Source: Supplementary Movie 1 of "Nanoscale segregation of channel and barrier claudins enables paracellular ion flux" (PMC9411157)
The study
Claudins are membrane proteins that polymerise into thin strands, which form the meshworks of tight junctions between cells. The authors use super-resolution STED microscopy in cells and tissues to see how meshworks of one or several claudins are organized.

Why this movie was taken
Chemical fixation might alter meshwork shape, so one claudin was also filmed live. COS-7 cells (monkey kidney, fibroblast-like, without claudins of their own) express SNAP-tagged claudin-3, labelled with the dye BG-JF646. This is the only channel, shown in grey; brighter means more labelled claudin-3. The view is a flat region where neighbouring cells overlap and a tight-junction-like meshwork forms. Single panel, 25 frames, one every 10 s (about 4 min), no printed clock; smoothed with a 20 nm Gaussian blur. The white rectangle and arrow were added by the authors to mark an area of interest. Yellow scale bar 1 µm.

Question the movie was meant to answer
What does the claudin-3 meshwork look like in living cells, and do its strands and meshes change or stay the same over minutes?

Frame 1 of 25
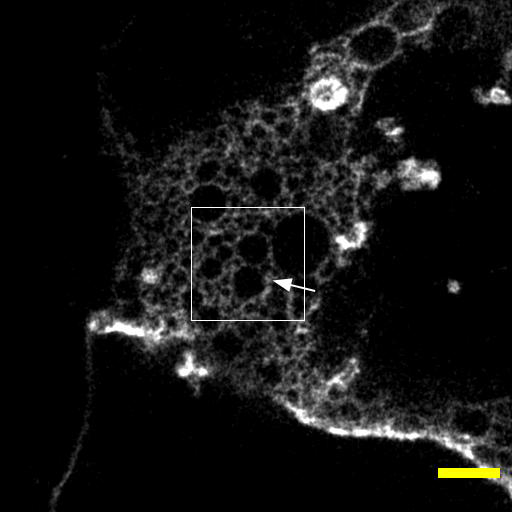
Claudin-3 has built a tight-junction-like meshwork where two COS-7 cells overlap. Claudins span the membrane four times. From other work, they polymerise side by side within one membrane and bind claudins of the opposing cell through their extracellular loops, giving paired strands that seal the gap between cells in epithelia. COS-7 cells have no claudins of their own, so claudin-3 alone can account for this polymer, although host scaffold proteins or actin may still influence it.

The network is already well formed: strands join at branch points and enclose rounded, claudin-poor patches of membrane. Mesh size varies widely, from about 200 nm or less to almost 1 µm for the large mesh at the edge of the boxed area. The arrow marks strands beside a mesh of about half a micrometre, next to that large one. The bright borders are probably contact edges where membrane folds or stands upright, stacking more claudin-3 along the optical axis; the bright clumps and the ring may be internalised or folded membrane.

One frame cannot show whether this is a settled lattice or a moment in constant remodelling. The coming minutes test whether strands break, rejoin or slide, and whether meshes merge, divide or persist, all without fixation.

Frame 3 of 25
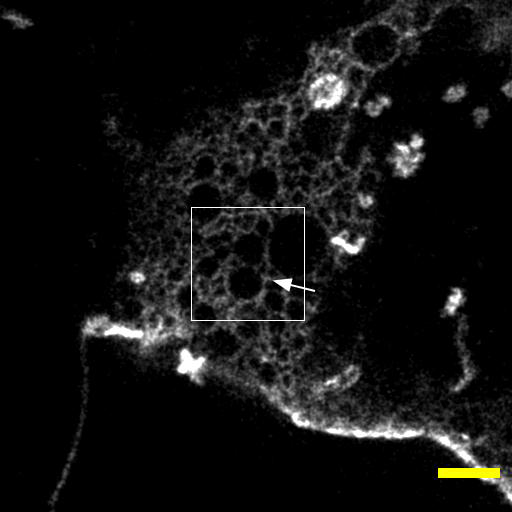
Over 20 s the claudin-3 meshwork keeps its architecture while its strands bend and shift. The large mesh, the half-micrometre meshes in the box and those above it all remain recognisable, displaced by only about 100 nm or less. No unambiguous break or fusion of a large mesh is visible. Flexible strands held at lasting branch points would behave this way, with some of the displacement probably coming from membrane or cell movement. Below the arrow, small rounded meshes become clearer, either because strands rearranged or because that membrane came into better focus.

The bright claudin-3 clumps outside the meshwork are far more mobile: the largest changes shape and moves roughly 0.3 µm, and a bright body with a tail over 1 µm long newly appears. This favours the earlier guess that some are internalised membrane, probably endosomes and tubules carried by the cytoskeleton, although entry into the focal plane could also explain sudden appearances.

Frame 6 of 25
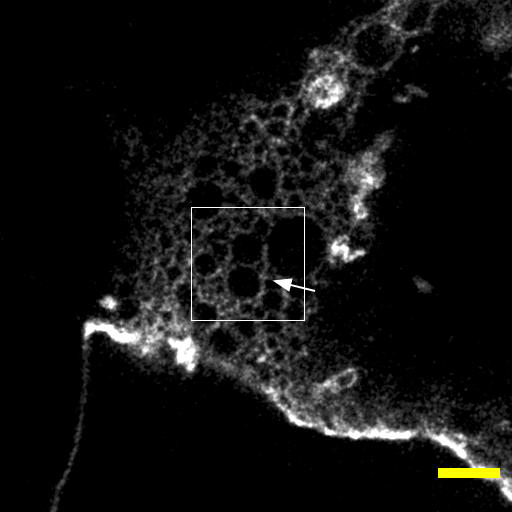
The claudin-3 lattice keeps its larger layout, but one link gives way briefly: the strand between the two half-micrometre meshes in the box appears interrupted for a single frame. It is whole at 30 s, has a gap of roughly 0.1 µm at 40 s in which the signal drops almost to the level inside the meshes, with its two pieces out of line, and runs across again at 50 s. A break that rejoined would do this, and in fibroblasts claudin-2 strands often break and anneal [PMC7946388]. One noisy frame cannot exclude a momentary dip out of focus, though few other borders between meshes drop as low. The strand by the arrow and the neighbouring large mesh persist with slight bending. The smallest meshes vary too much to tell remodelling from noise.

Claudin-rich membrane moves quickly alongside. The largest clump changes shape, then moves about 0.6 µm to the meshwork border, stretches out and touches a smaller, nearly stationary body. This could be an endosome docking or fusing, or a folding membrane; overlap alone cannot show that it delivers claudin-3 to strands. The tailed body is gone within 10 s, probably out of the focal plane. The bright round structure at the upper border barely moves, so it may be anchored to the contact.

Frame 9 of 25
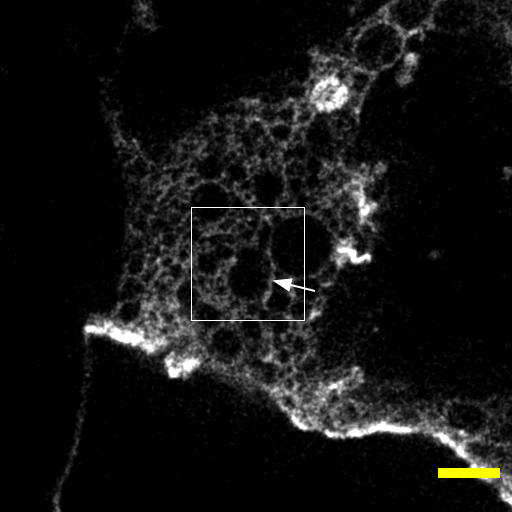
The claudin-3 meshwork now remodels for good at its weak link: the two neighbouring half-micrometre meshes in the box merge. The strand between them, which had already looked broken for one frame at 40 s and was whole at 50 s, is still present at 60 s and gone at 70 s. It leaves one irregular opening that becomes rounder, about 0.6 by 0.8 µm, by the current frame. The gap lasts while nearby strands stay visible, so a real break is more likely than flicker or lost focus. Losing the same strand twice suggests that its claudin-claudin contacts, or its junctions, were unstable there, and that rejoining succeeded once and then failed.

Claudin-3 brightens at the point where the strand met the left side of the opening, from the frame before the loss onward, and a short stub remains on the opposite side. The strand's material may have retracted into these ends, although membrane passing out of plane could also brighten the spot. The rounding suggests that tension or strand stiffness is redistributed once the link is lost, though membrane movement could contribute. The strand at the arrow holds, now separating the merged mesh from the large one, so the lattice is locally dynamic within a largely lasting framework.

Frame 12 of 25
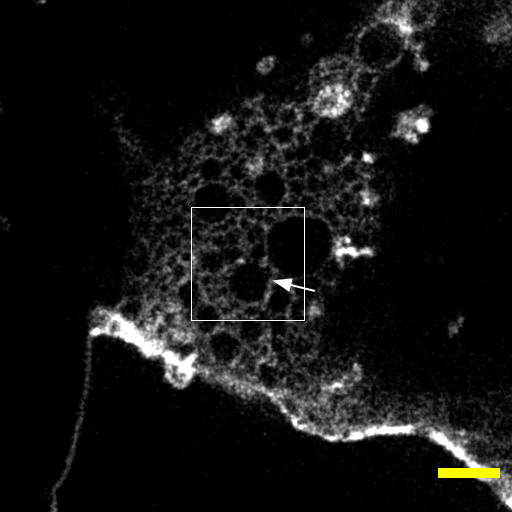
The claudin-3 meshwork keeps its new opening for 30 s, so the merger was a lasting break rather than a flicker. The merged mesh shortens from about 0.85 to 0.65 µm and becomes nearly circular as claudin-3 signal fills in at its upper end. Surrounding strands were probably drawn inward, or a new strand closed off that end; the signal there is too fine to tell. A roughly circular outline fits strands relaxing toward even curvature once the link was lost. The strand at the arrow and the large mesh hold, so remodelling stays local.

Along the meshwork border, the elongated claudin-rich body splits within 10 s into two spots that stay nearby, and small meshes become clearer where it lay. This could be membrane fission, or a fold flattening or leaving focus. Beyond the border, a larger body appears within 10 s and gains a bright core, probably an endosome. The zigzag body beside the large mesh barely moves, suggesting a tethered fold or tubule. None visibly feeds claudin-3 into strands.

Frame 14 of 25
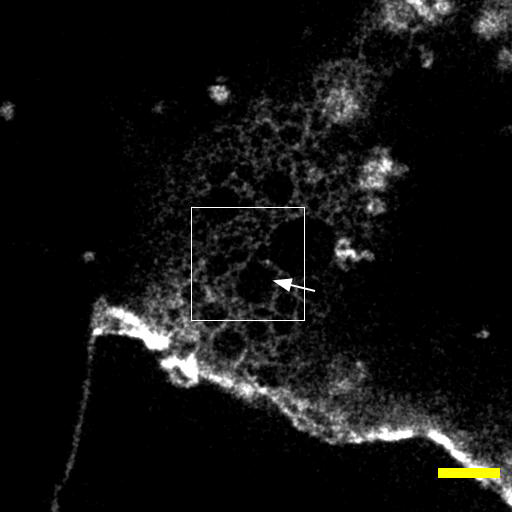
The claudin-3 lattice keeps its opening for another 20 s and mainly shifts as a unit. The merged mesh, the large mesh and several neighbours move just under 0.1 µm in the same direction, so drift of the membrane or cell explains part of the arrow strand's displacement. A diagonal strand still lies between the merged and large meshes, but its upper attachment is faint; a new gap there cannot be confirmed. The strands dim unevenly: those farther from the contact edge lose a third or more of their signal, while those beside the edge hardly change. Membrane tilting or moving out of focus would do this more readily than bleaching, which should dim all of them, and the unchanged layout argues against disassembly.

Claudin-rich membrane moves much faster. The larger body outside the meshwork becomes two-lobed, then in the last 10 s shifts about 0.7 to 0.8 µm to the border and overlaps one of the two spots there, as expected for motor-driven endosome transport; fusion is not shown. A vesicle on the opposite side, if the same one, reverses direction. The contact edge, meanwhile, opens into double lines in places, probably a fold spreading or tilting, supporting the upright-membrane reading.

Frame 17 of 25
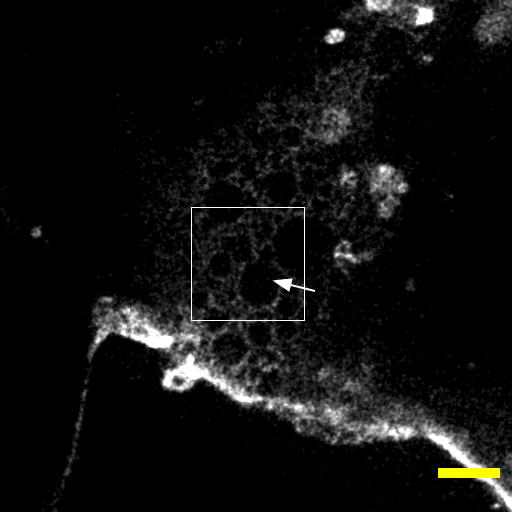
The claudin-3 lattice settles around its new opening: about 90 s after the dividing strand was lost, no new strand crosses the merged mesh, which stays nearly circular at roughly 0.65 µm. The large mesh and the rounded mesh just outside the box also persist. The boundary near the arrow is faint but still discernible, so a second break is not established. Two smaller meshes beside the merged one look clearer, but fading strands make new remodelling hard to tell from noise or focus.

A claudin-rich vesicle outside the meshwork travels about 2 µm in one general direction over 30 s, probably along the cytoskeleton. The border bodies regroup into a clustered mass beside a separate spot, without proven fusion. The round structure at the upper border shifts about 0.35 µm, weakening the earlier idea that it is anchored. The contact edge broadens into textured membrane near its corner and its ring opens a clearer lumen, probably as folds tilt or spread.

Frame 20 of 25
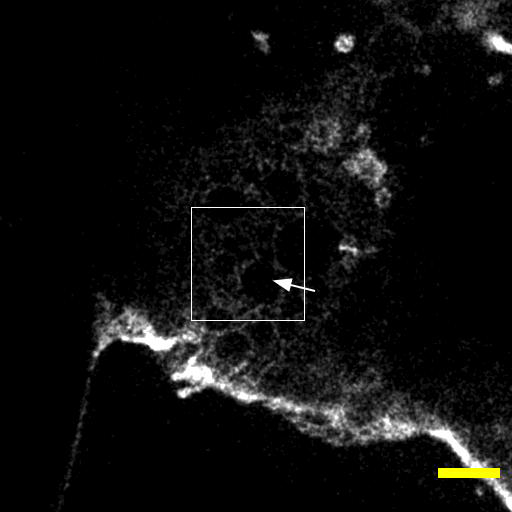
The claudin-3 lattice keeps its enlarged opening, now about two minutes after the dividing strand broke, with no detectable strand regrown across it. Its outline nearly vanishes 20 s into this interval, then returns in the same place as a round mesh of about 0.6 µm, so that fading was a focus or signal dip rather than disassembly. The large mesh and the rounded one just outside the box also persist. A curved strand again borders the large mesh above the arrow, but its link lower down is too faint to trace. The smaller meshes beside the merged one lose definition, probably for the same reason.

At the contact edge, the claudin-rich ring collapses and opens into two prongs within 20 s, favouring a folded membrane loop over a closed vesicle. The border cluster shifts about 0.4 µm, leaving a small ring-like body beside it. A round body beyond the border now shows a dim centre, as expected if claudin-3 sits in an endosome's limiting membrane.

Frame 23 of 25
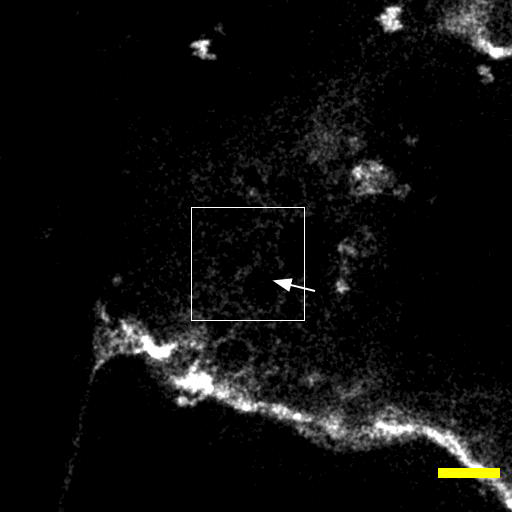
The claudin-3 lattice shows no further resolvable break or rejoining over these 30 s, although its strands in the box fade almost into the noise. The merged mesh remains a claudin-poor area with a broken-looking rim, and no strand can be seen across it. The rounded mesh between the box and the contact edge stays in place with its rim partly traceable, so general disassembly is unlikely; bleaching or focus loss is the likelier cause. The link at the arrow can no longer be judged.

Claudin-rich membrane stays mobile. A vesicle beyond the border travels about 1 µm toward the meshwork in 10 s, then partly backs away, as endosomes do when opposing motors alternate. The zigzag body beside the large mesh spreads and then resolves into two spots about 0.7 µm apart, so it is less firmly tethered than suggested earlier. At the contact edge, the two prongs shorten into a compact mass and the double lines draw together, probably as folds close or tilt.

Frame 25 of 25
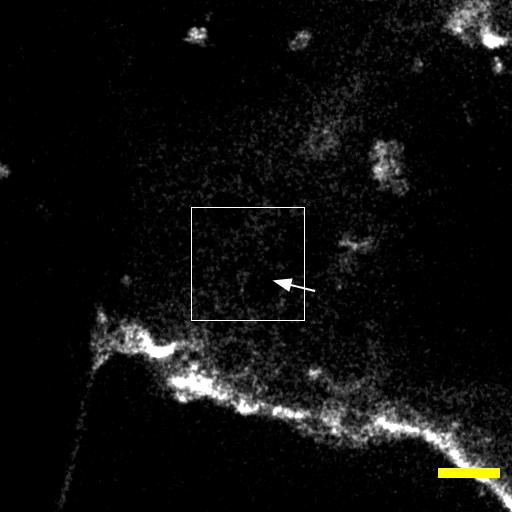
The claudin-3 lattice shows no further break or rejoining that can be resolved in the last 20 s, because its strands in the box barely exceed the noise. Their signal falls again by 230 s, then recovers by about half at 240 s, together with the strands near the contact edge and the thin process beyond it. Bleaching cannot reverse in this way, so membrane moving in and out of focus explains at least part of the dimming. The rounded mesh between the box and the contact edge can still be recognised in place, which argues against general disassembly. Whether the arrow strand survives, or a new strand has crossed the merged mesh, cannot be told.

Claudin-rich membrane keeps reshaping. The border cluster shifts about 0.6 µm within 10 s, then comes about 0.3 µm back and lengthens to roughly 0.9 µm, probably as endosomes pull apart or a fold stretches. Of the two spots beside the large mesh, the lower first approaches the upper and then fades, leaving a thin forked body; fusion, a tubule and defocus all remain possible.

Over four minutes, then, living cells kept a fixation-free meshwork whose larger framework mostly lasted while one strand between two meshes opened, apparently rejoined, and was then lost. No strand was seen to regrow across the opening, and claudin delivery was not shown.

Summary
Claudin-3, the only claudin in these COS-7 cells, polymerises into strands that branch and enclose claudin-poor membrane. From other work, strands of neighbouring cells pair through their extracellular loops. At 0 s the meshwork was already formed, with meshes from about 200 nm or less to almost 1 µm. Over the first 60 s strands bent and shifted by about 100 nm or less, while the larger meshes stayed recognisable. The strand between two half-micrometre meshes appeared broken at 40 s, was whole again at 50 and 60 s, and was gone at 70 s, so the two meshes merged. By 110 s the merged mesh had shortened and become nearly circular, probably as tension redistributed or its upper end closed. No strand was seen to divide it again through 190 s, while the large mesh and the rounded mesh near the contact edge persisted. The strands faded unevenly after about 2 min, and by 240 s those in the box could hardly be told from noise. Throughout, claudin-rich bodies, probably endosomes or folded membrane, moved and changed shape within 10 s.

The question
The movie answers partly. Frames 1 to 6 clearly show that living, unfixed cells have a branched claudin-3 meshwork of rounded meshes with very varied sizes, so fixation is not needed to produce this architecture. Both stability and change occur: the larger framework mostly lasts for minutes, but a strand can be lost within 10 s. Frames 4 to 6 show the brief gap and probable rejoining; frames 7 to 12 the lasting loss, merger and rounding; frames 14, 17 and 20 show that the opening persists. Frames 23 and 25 are too faint to judge strands. One lasting break and one probable reversible break give no rate. Growth of wholly new strands, turnover of the smallest meshes and claudin exchange within strands remain unresolved.

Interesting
First, the same strand seemed to open and rejoin before it was lost, and the merged mesh then rounded within about 40 s. In fibroblasts, claudin-2 strands often break and anneal, and new claudin-2 is added at strand ends [PMC7946388]; claudin-3 strands may be repaired likewise. The loss and rounding are fairly certain; the rejoining rests on one frame, and tension, bending stiffness or a strand closing the upper end could cause the rounding. Faster imaging, and laser cutting of single strands with and without actin inhibitors, would test this.

Second, claudin-3 bodies moved up to about 1 µm in 10 s, and one reached the meshwork border, while a few looked ring-like. This could be endosomal recycling of claudin-3, or cross-over endocytosis, in which joined claudins enter one cell in double-membrane vesicles [PMC5557494]. Movement is certain, identity only moderately so, and delivery unproven. Differently labelled claudin-3 in the two cells, Rab markers, nocodazole and a membrane-impermeant SNAP dye would help.

Third, the contact edge stayed bright while the meshwork faded. The boxed strands held nearly steady for about 2 min, faded earlier and more strongly away from the edge than beside it, and partly recovered in the last frame. Membrane tilting or leaving focus fits this better than bleaching alone, though bleaching may add to it, and display saturation hides changes at the edge. Confidence is moderate. Unsaturated z-stacks over time, with FRAP at both sites, would decide.

